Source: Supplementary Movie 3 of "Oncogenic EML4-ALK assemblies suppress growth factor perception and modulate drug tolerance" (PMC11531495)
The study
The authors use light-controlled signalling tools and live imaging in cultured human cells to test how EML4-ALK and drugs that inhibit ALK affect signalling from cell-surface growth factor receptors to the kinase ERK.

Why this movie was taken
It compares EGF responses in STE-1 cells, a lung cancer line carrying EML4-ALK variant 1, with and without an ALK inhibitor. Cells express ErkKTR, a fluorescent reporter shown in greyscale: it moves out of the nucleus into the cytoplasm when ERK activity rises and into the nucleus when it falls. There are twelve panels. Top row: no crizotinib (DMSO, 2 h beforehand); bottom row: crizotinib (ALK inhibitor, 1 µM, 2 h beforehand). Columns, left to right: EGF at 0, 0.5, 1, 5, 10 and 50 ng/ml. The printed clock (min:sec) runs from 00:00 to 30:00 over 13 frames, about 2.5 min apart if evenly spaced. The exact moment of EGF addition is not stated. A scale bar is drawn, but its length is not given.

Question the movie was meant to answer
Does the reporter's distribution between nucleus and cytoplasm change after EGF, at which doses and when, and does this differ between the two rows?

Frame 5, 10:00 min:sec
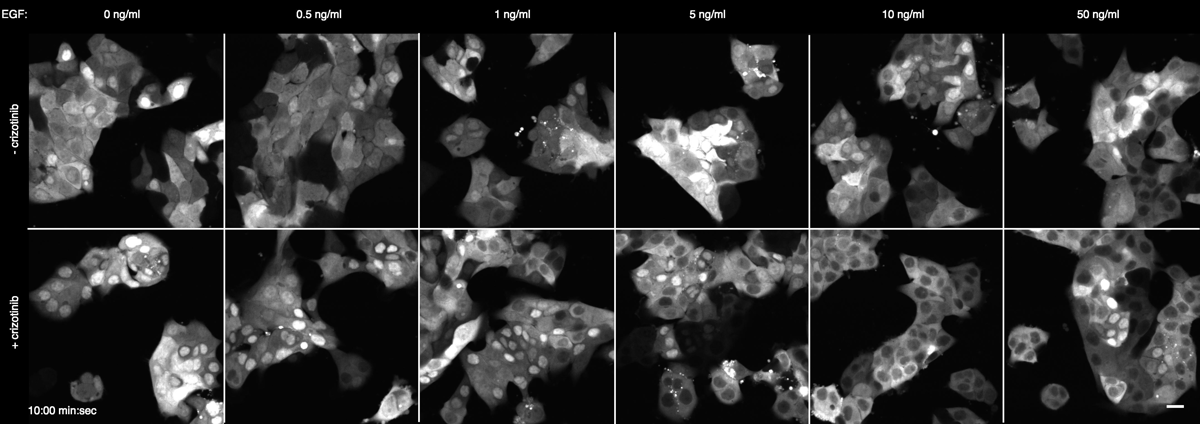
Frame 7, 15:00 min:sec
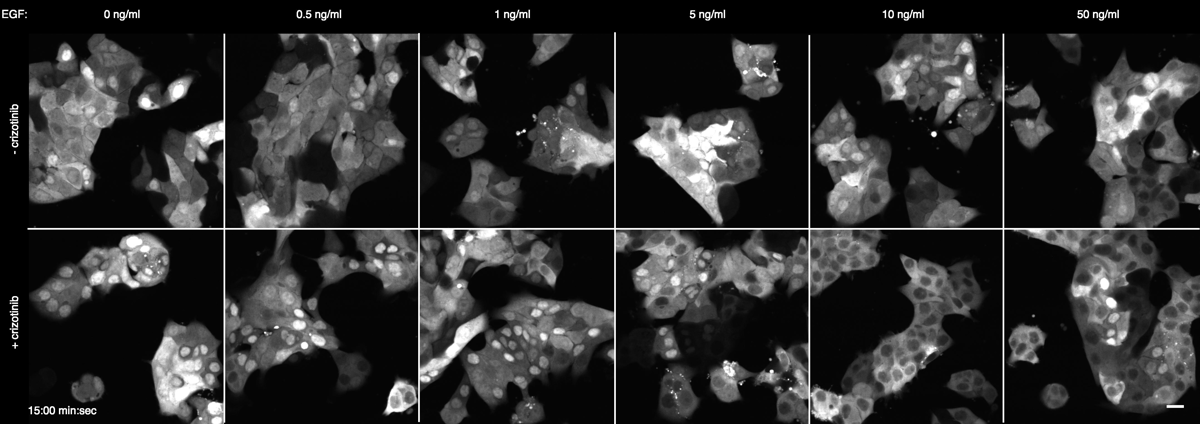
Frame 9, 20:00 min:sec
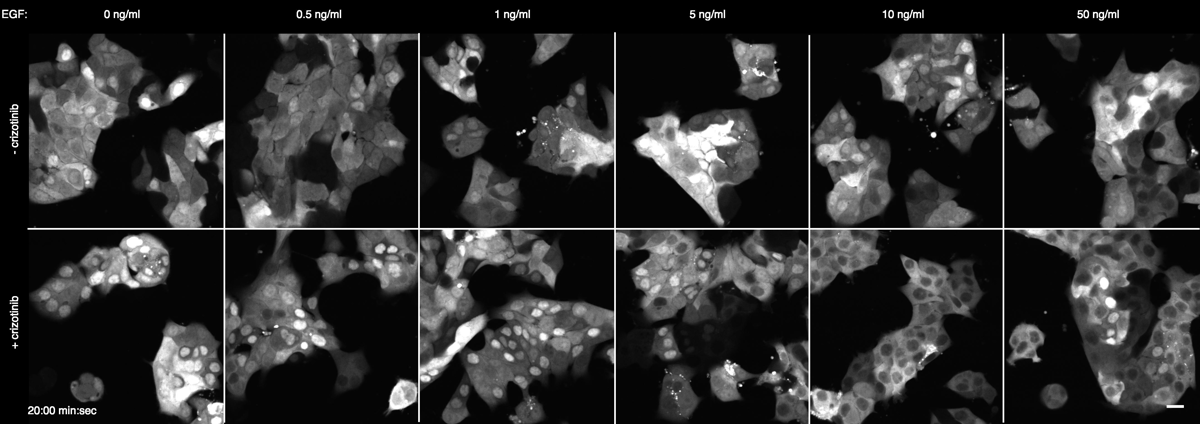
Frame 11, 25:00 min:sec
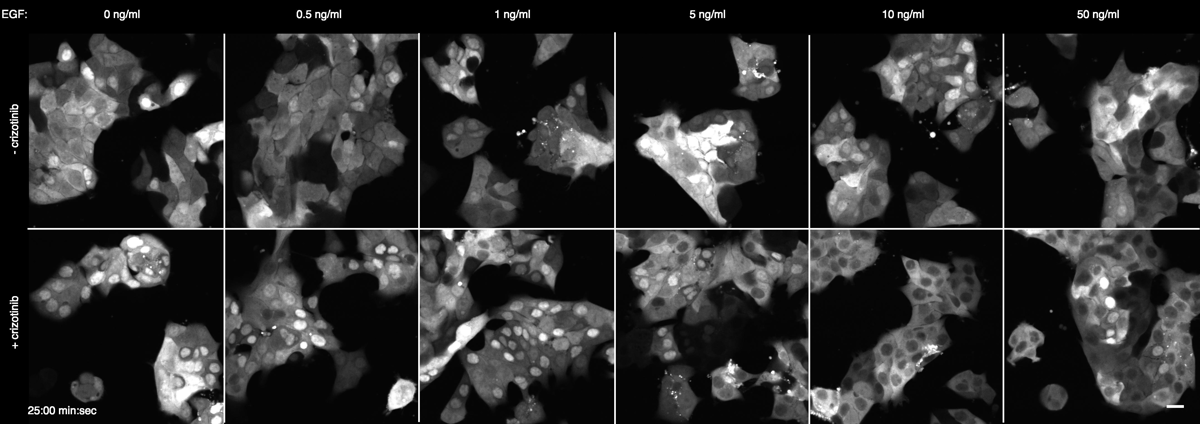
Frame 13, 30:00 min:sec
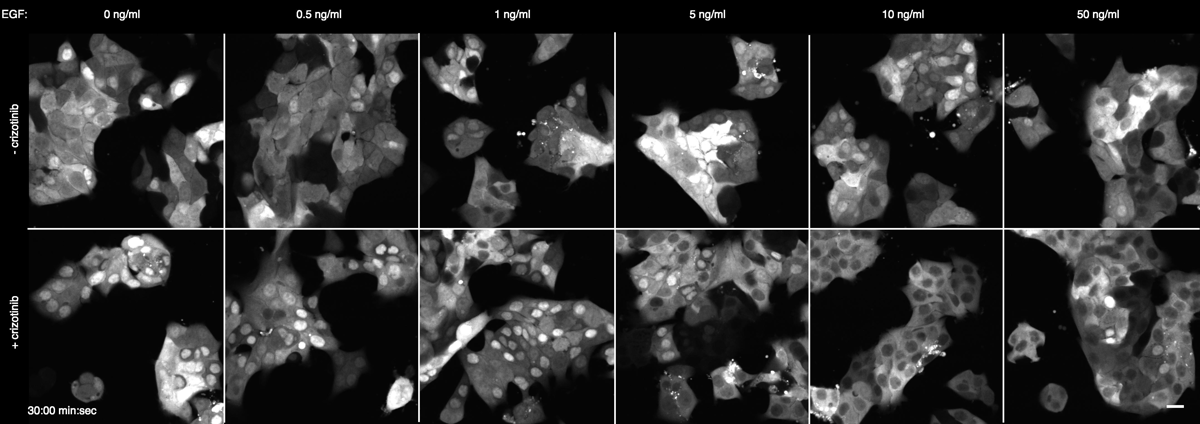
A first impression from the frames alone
Late, almost simultaneous ERK activation of neighbouring cells around a cell that turns ragged. Seen: these cells stay even for most of the movie. One nucleus darkens at 27:30 and at least four neighbours have exported ErkKTR by 30:00, while a thin cell among them becomes granular and ragged. The timing is far too late and too local for bath EGF, and most untreated cells barely respond to 1 ng/ml. Known from other epithelia: dying or extruding cells can spread ERK activation through shed EGFR ligand. Inference: local ligand may get past the poor EGF sensitivity of cells with active EML4-ALK, which would matter for drug-induced death in tumours. This is one event with two informative frames, and coincidence or mechanical damage remain possible.

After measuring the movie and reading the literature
Cells pulse together beside a cell turning ragged
In one small island of lung cancer cells given no ALK drug, at least four cells switched on ERK within about five minutes as a thin neighbour turned ragged and granular; it resembles the pulses the paper links to dying cells under the drug, but death and cause are untested here.

Cells driven by EML4-ALK are thought to hear growth factors poorly because the fusion protein soaks up adapters. The source paper argues that ALK inhibitors restore hearing, so neighbours of dying cells show brief ERK pulses from shed EGFR ligand. One island in the 1 ng/ml EGF panel without inhibitor shows something similar.

What cannot be tested comes first. The movie ends at 30:00 with two informative frames. There is no death marker, no EGFR or MMP inhibitor, and no ALK readout here. The available control went against a general rule: neither of two clear deaths in Movie 4 DMSO had a visible responding cluster, and 0 of 4 regions beside the second rose. Those cells had no added EGF. Three other candidates that I first called deaths look like divisions and were withdrawn.

What is seen is solid. The island is quiet to about 25:00. By 27:30 the thin cell is ragged and one neighbour is exporting the reporter; by 30:00 the thin cell is granular. Of seven usable cells or nuclei, four respond clearly, with cytoplasm/nucleus ratios rising from 0.91 to 2.11, 1.14 to 2.25, 0.90 to 1.41 and 0.90 to 1.35; two respond weakly and one does not. Drift, saturation and brightness do not explain it. Two of the three largest sudden local changes in the row are here, the third being moving debris.

The cause is open. In Movie 4 with ALK inhibitor, two hand-checked nuclei rose abruptly (0.98 to 1.88, 0.85 to 1.33) as a nearby cell turned granular. The likeness favours a death-linked local signal, but the first responder here may start before the thin cell changes. A mechanical signal, a shared trigger, priming by bath EGF, or weak ALK activity in this island remain possible. A late response to bath EGF alone is unlikely, because other panels respond by about 5 minutes and the nearest island does not change.

The paper says pulses were not observed in untreated cells even beside dying ones. Its Fig 6K nevertheless has about three nonzero points in the DMSO neighbour column (n = 20 deaths), and Fig 6L shows about 4%. So the exception is already plotted, though not discussed. Death-induced ERK waves are known in epithelia without the fusion (PMC7498266, PMC9499537, PMC11308913). What is left as new is one visible untreated example with at least four cells.

It questions the word 'essential', from one event, and leaves the paper's quantitative effect intact. The next test is many DMSO deaths at 0 and 1 ng/ml EGF, imaged every 20-30 s with a death dye, with and without EGFR or MMP inhibitor.

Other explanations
1. Mechanical or calcium signal from a tearing or contracting cell, not EGFR ligand (about 15%): the island outline changes; no inhibitor arm to test it.
2. A shared trigger, or A itself, activates the island, and the thin cell's change is a consequence or coincidence (about 15%): A starts as early as the thin cell. Independent spontaneous pulses are improbable: about 15% of DMSO cells pulse at all in 22 h (Fig 6G).
3. Late response to bath EGF alone (about 5%): bath responses begin by about 5 min in responsive panels; 1 ng/ml is not significant in DMSO at 15 min (Fig 6B); the nearest island is unchanged. Priming by bath EGF together with a local signal is not excluded, and Movie 4 has no added EGF.
4. Pre-division pulse (under 3%): described in Methods; would not align in four cells.
5. Focus, bleaching, saturation or display (under 3%): checks.
Modifier, not exclusive: low EML4-ALK or weak adapter sequestration in this island (about 20%); untestable here.

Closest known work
PMC11531495 (source, opened) is nearest: same cells and reporter, the same picture under ALKi, and rare nonzero untreated deaths in Fig 6K. Left as new: one visible untreated example, with four or more cells activated, in 1 ng/ml EGF.
PMC7498266 (opened): spontaneous death followed by ERK waves in MCF10A, and ADAM17/EGFR-dependent waves around oncogene-expressing cells; receivers lack a driver fusion.
PMC9499537 (opened): EGFR-dependent ERK waves around apoptotic cells in human colon monolayers.
PMC11308913 (opened): method paper on apoptosis-induced ERK waves in MCF10A; cites Gagliardi 2021, which was not opened.
PMC12247869 (keyword passages opened): STE-1 signalling capacity before and after oncogene inhibition; no dying-neighbour passage found.

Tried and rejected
Correction to my first version: it counted four Movie 4 DMSO break-ups as deaths. On re-viewing at larger scale, three (about 09:50, 13:15, 16:45) are rounded cells that pinch or split and re-round, more likely divisions. They were removed, leaving two clear deaths; this weakens the negative control.
Automatic nucleus/ring ratio over all panels failed (NaN, values over 100) and was discarded, so no claim is made about amplitude relative to saturating EGF.
The dark-spot scan of Movie 4 DMSO flagged debris, rounding cells and motion; not every flagged frame was viewed. Thus unrecognised untreated pulses or deaths may remain.
In the ALKi positive control, one region pair overlaps the same nucleus, so it is counted as two nuclei, not three.
Seven searches found no report of this event in undrugged ALK-fusion cells nor did an eighth; absence from these searches is weak evidence.

